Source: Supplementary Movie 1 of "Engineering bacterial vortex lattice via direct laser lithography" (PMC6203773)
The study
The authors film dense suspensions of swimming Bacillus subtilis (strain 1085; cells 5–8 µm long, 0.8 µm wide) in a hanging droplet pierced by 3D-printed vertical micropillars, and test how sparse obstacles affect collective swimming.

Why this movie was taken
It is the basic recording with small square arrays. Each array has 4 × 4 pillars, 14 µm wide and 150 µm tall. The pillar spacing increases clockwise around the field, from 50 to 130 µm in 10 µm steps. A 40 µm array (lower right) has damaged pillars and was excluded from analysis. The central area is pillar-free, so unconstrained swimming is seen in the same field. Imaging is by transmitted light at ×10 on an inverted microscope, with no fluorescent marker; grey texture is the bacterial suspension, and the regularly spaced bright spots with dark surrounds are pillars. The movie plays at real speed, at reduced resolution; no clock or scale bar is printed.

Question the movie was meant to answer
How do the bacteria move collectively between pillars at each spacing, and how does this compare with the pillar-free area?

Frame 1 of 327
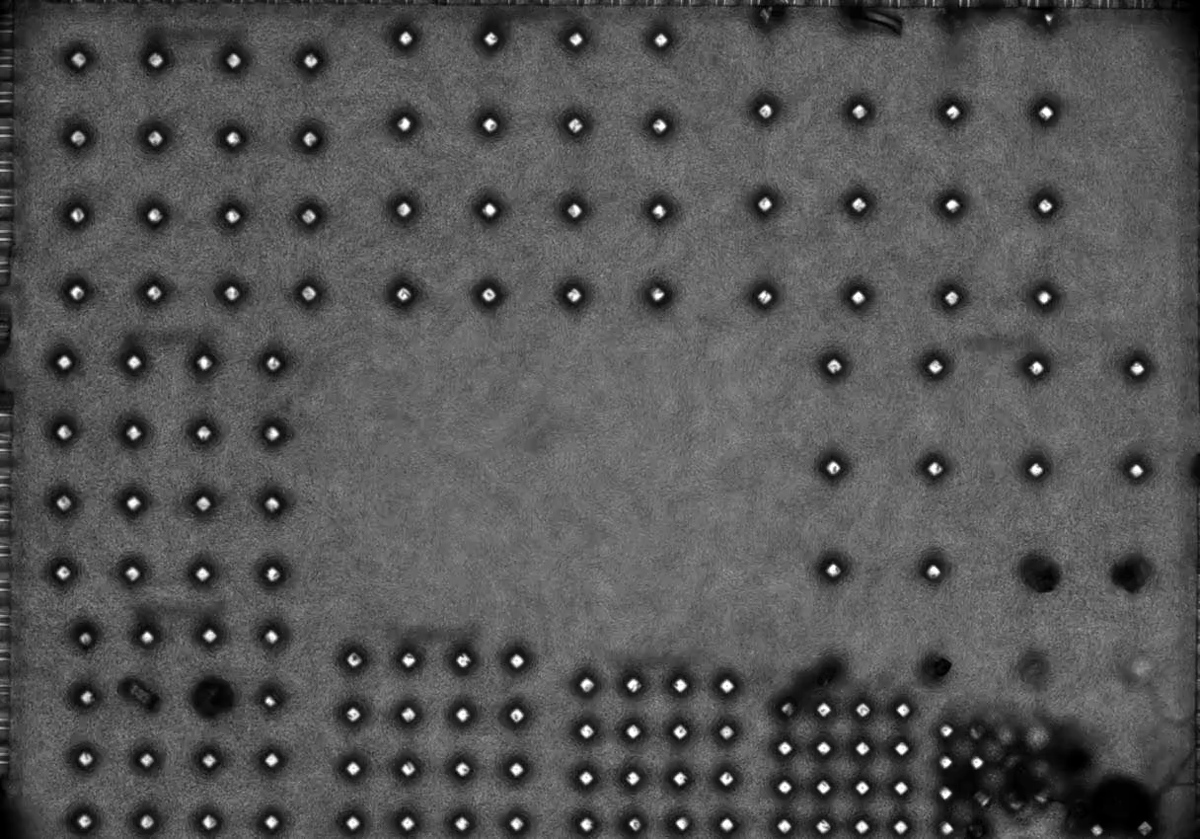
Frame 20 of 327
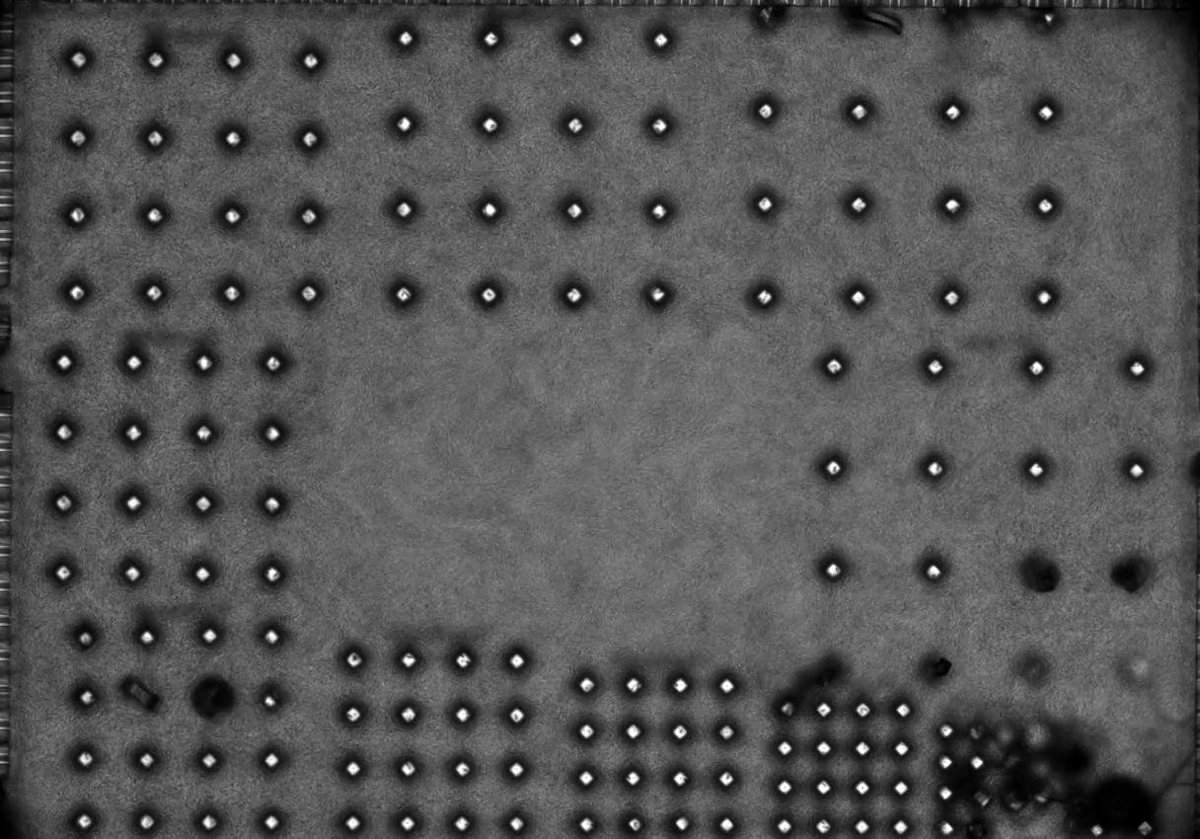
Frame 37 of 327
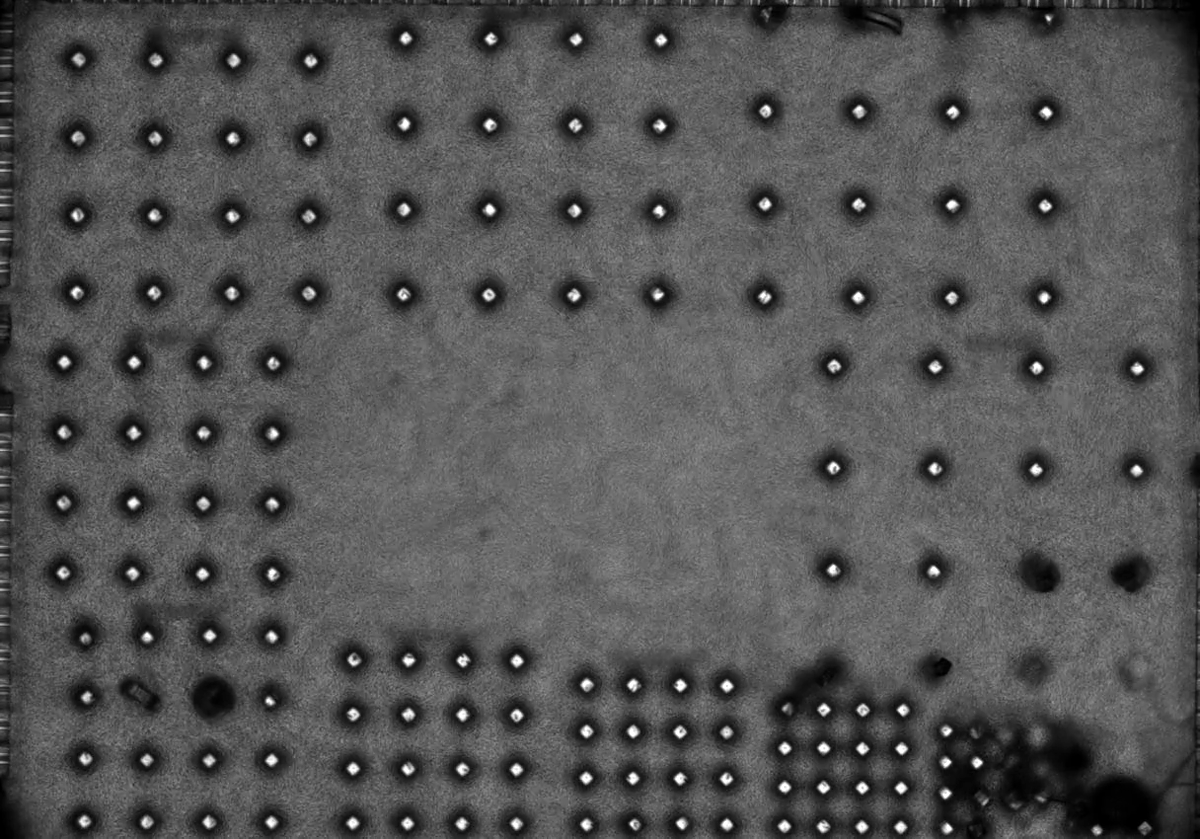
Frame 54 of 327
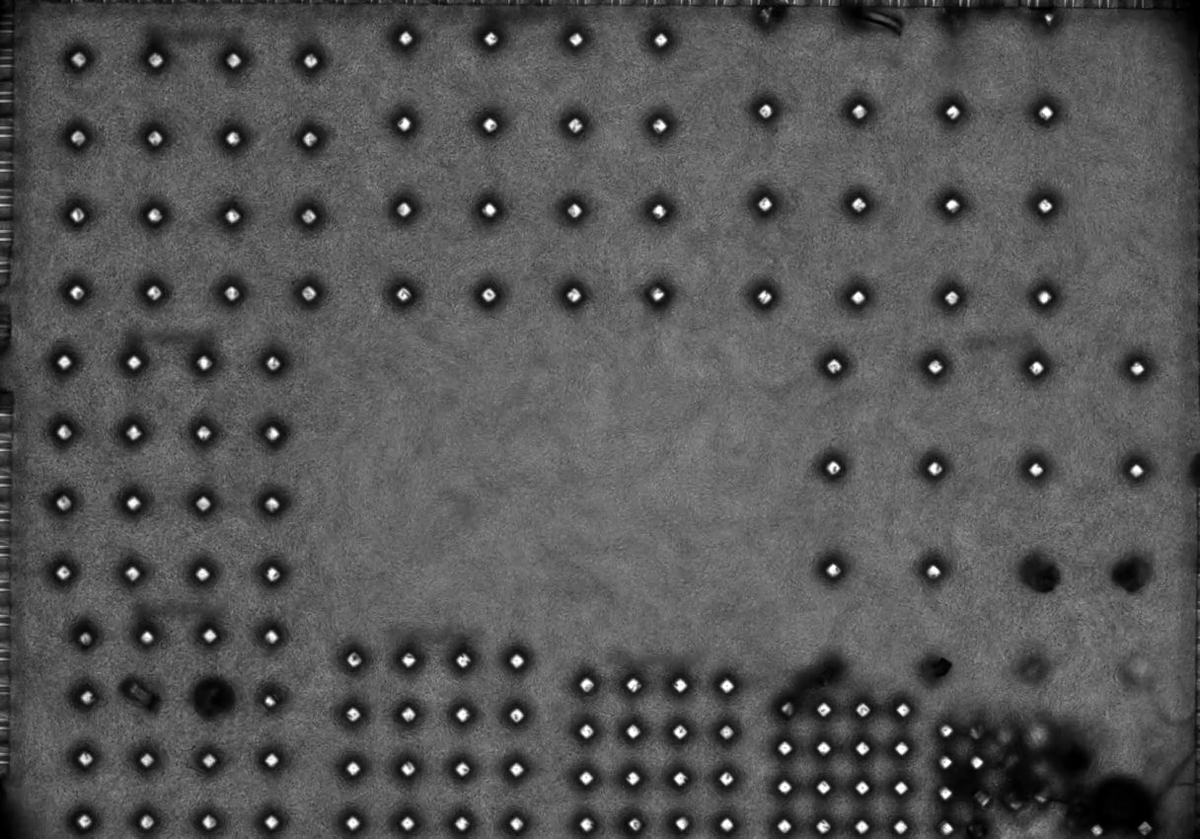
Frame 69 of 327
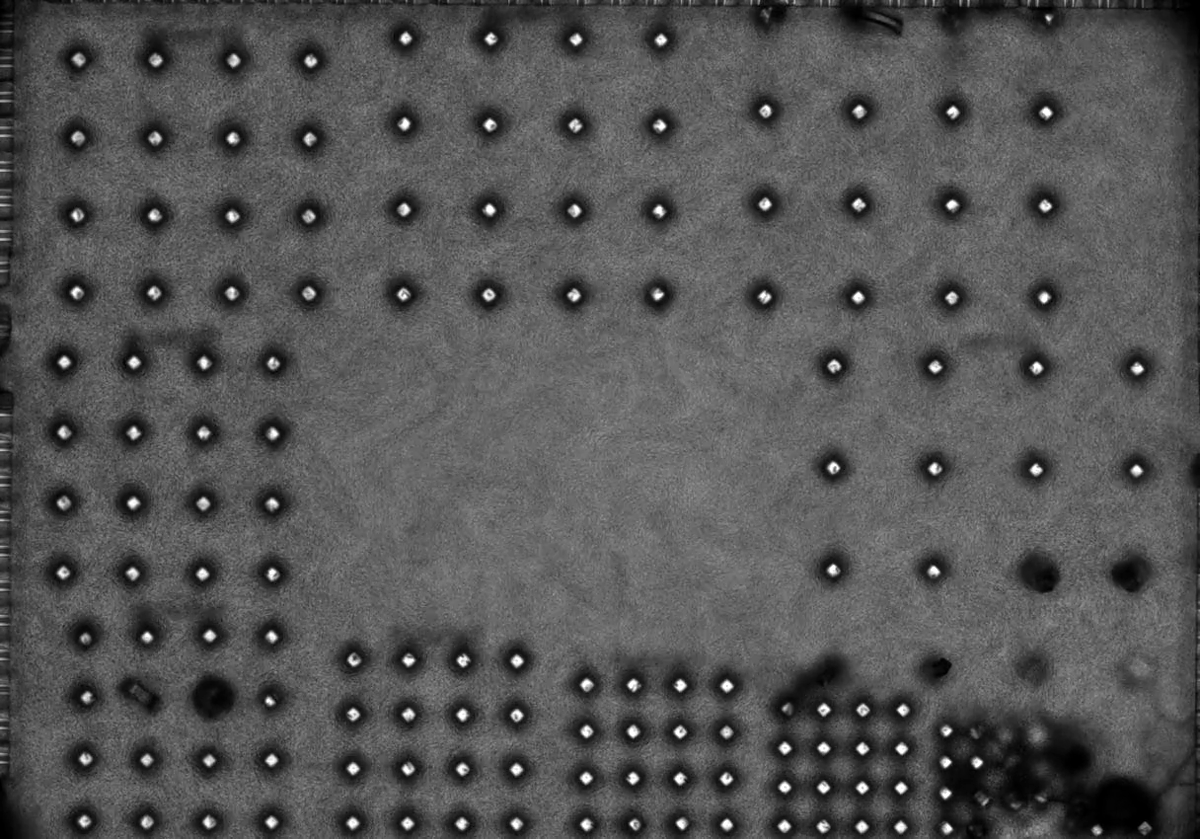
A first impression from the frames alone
The vortex checkerboard at 80 µm survives two visibly defective interior pillars. Throughout the movie two neighbouring interior pillars of the 80 µm array look abnormal: one is an elongated dark object without the normal bright tip, the other is a large dark disc. Between them they border several of the nine gaps, yet the notes measure nearly continuous full alternation there. This suggests that bacterial vortex order tolerates defects, either because a deformed or enlarged obstacle still supplies enough drag or because neighbouring swirls hold their partners in place. The background mentions damage only at 40 µm, and the notes did not use these pillars as a natural perturbation test.

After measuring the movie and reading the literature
Vortex checkerboard persists around two distorted pillars
In one 4 by 4 grid of pillars, filmed for ten seconds, swirls of swimming bacteria kept alternating in direction although two central pillars were distorted or hidden, with a hint of weaker swirling beside one of them.

Not testable here: what lies beneath the dark disc, and what happens when a pillar is truly removed. The cause of the persisting order is therefore open. The rest concerns one array, two abnormal pillars and one ten-second recording.

Dense Bacillus subtilis swims as shifting swirls; a square grid of thin pillars turns these into a checkerboard of opposite rotations when the spacing suits the swirl size. In the 80 µm array one interior pillar is a slanted rod and its neighbour an opaque disc about 54 µm wide, throughout. They touch six of nine gaps.

The checkerboard is there. In the authors' sign overlay, made from the first half of this recording, no gap of the six reverses, and all nine alternate in 97.6% of frames. My flow measurement agrees: 91% at 80 µm, 90% at intact 70 µm, 26% at 90 µm, 0-6% on grids laid over open suspension. Wrong signs are few, 11 of 654 readings in affected gaps and 8 of 327 in the others.

It may not be free of cost. Swirl strength in affected gaps is 0.92 of the others (0.83-1.03), not a significant difference. The two gaps right of the disc reach only 0.83 (0.68-0.96), although that split was chosen afterwards and the intact 70 µm array leans the same way. The straining flow expected around a pillar is normal at the slanted rod but weak at the disc, level with the upper range of pillar-free sites. The movie is also shorter than the paper's persistence time at this spacing.

The simplest reading is that the slanted pillar still works as an obstacle. For the disc that is inference; neighbours may help, since persistence rises with neighbour number, but fluctuations of adjacent swirls show no clear coupling.

The authors knew of the damage. The supplement excludes gaps next to distorted pillars and analyses only the bottom row here, so the first reader's remark that only 40 µm damage is mentioned does not hold for the supplement. The order is nevertheless displayed in Fig. 1a, Supplementary Fig. 3 and Movie 2 without comment in the passages read. The text's 'high sensitivity to defects' argues from 130 µm spacing, in effect missing pillars, so distorted but present ones do not contradict it.

No second defect exists in the five movies opened. Searches found no study of damaged pillars. What is left as new is a small comparison inside a published display. Deliberately damaged arrays would decide it.

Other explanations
1. Neighbouring swirls hold the pattern whatever the pillar's state (about 25% as main cause; may well contribute, especially at the disc). For: persistence rises with neighbour number (Fig. 4a); weak straining flow at the disc. Against: only three unaffected gaps; strength fluctuations of neighbouring gaps are barely correlated (-0.24 to 0.24 in the 80 µm array, similar at 70 µm), so the one test available gives no support, though it does not exclude coupling of direction.
2. Pillars intact at the depth of flow, obscured at the tip by meniscus, bubble or debris (about 12%). For: the disc is opaque. Against: the rod is plainly slanted, and the authors exclude gaps next to 'distorted pillars'.
3. PIV or static-pattern artefact (below 3%): mean removed; control grids, 60 µm and 90 µm negative; authors' signs agree.

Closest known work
Nearest opened: PMC6203773 (the source). Same: alternating swirls displayed in this very array. Left as new: only the comparison of gaps beside the two defects with the other gaps and with intact 70 µm. PMC4742889 (opened, keyword passage only): simulated vortex lattices set by friction; no passage on obstacles or pillars was returned. Abstracts only, not opened: PMC8463610 (active vortex crystals and melting, simulation), PMC5601458 (active gel ordered by patterned domains), PMC11929451 (vortex reversals in wells). No paper on damaged pillars in bacterial vortex lattices turned up; searches cover openly licensed titles and abstracts only.

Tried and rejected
Duplicate frames: none. Loss of strength across all six affected gaps: not significant (p = 0.45), but a loss up to 17% is inside the interval. Neighbour coupling from strength fluctuations: no clear signal. Damaged 130 µm pillars as second test: no stable order there to lose. Intact arrays elsewhere as benchmark: 3x3 windows fully alternate 46-84% of the time in the intact 9x9 80 µm array, 37% and 7% in two intact 4x4 70 µm arrays; some overlay frames had no readable sign and these are other recordings, so they cannot rank the damaged array, but they show order in intact arrays varies more than any defect effect seen here. The earlier wording that flow round both defects is normal was too strong and is withdrawn for the disc.

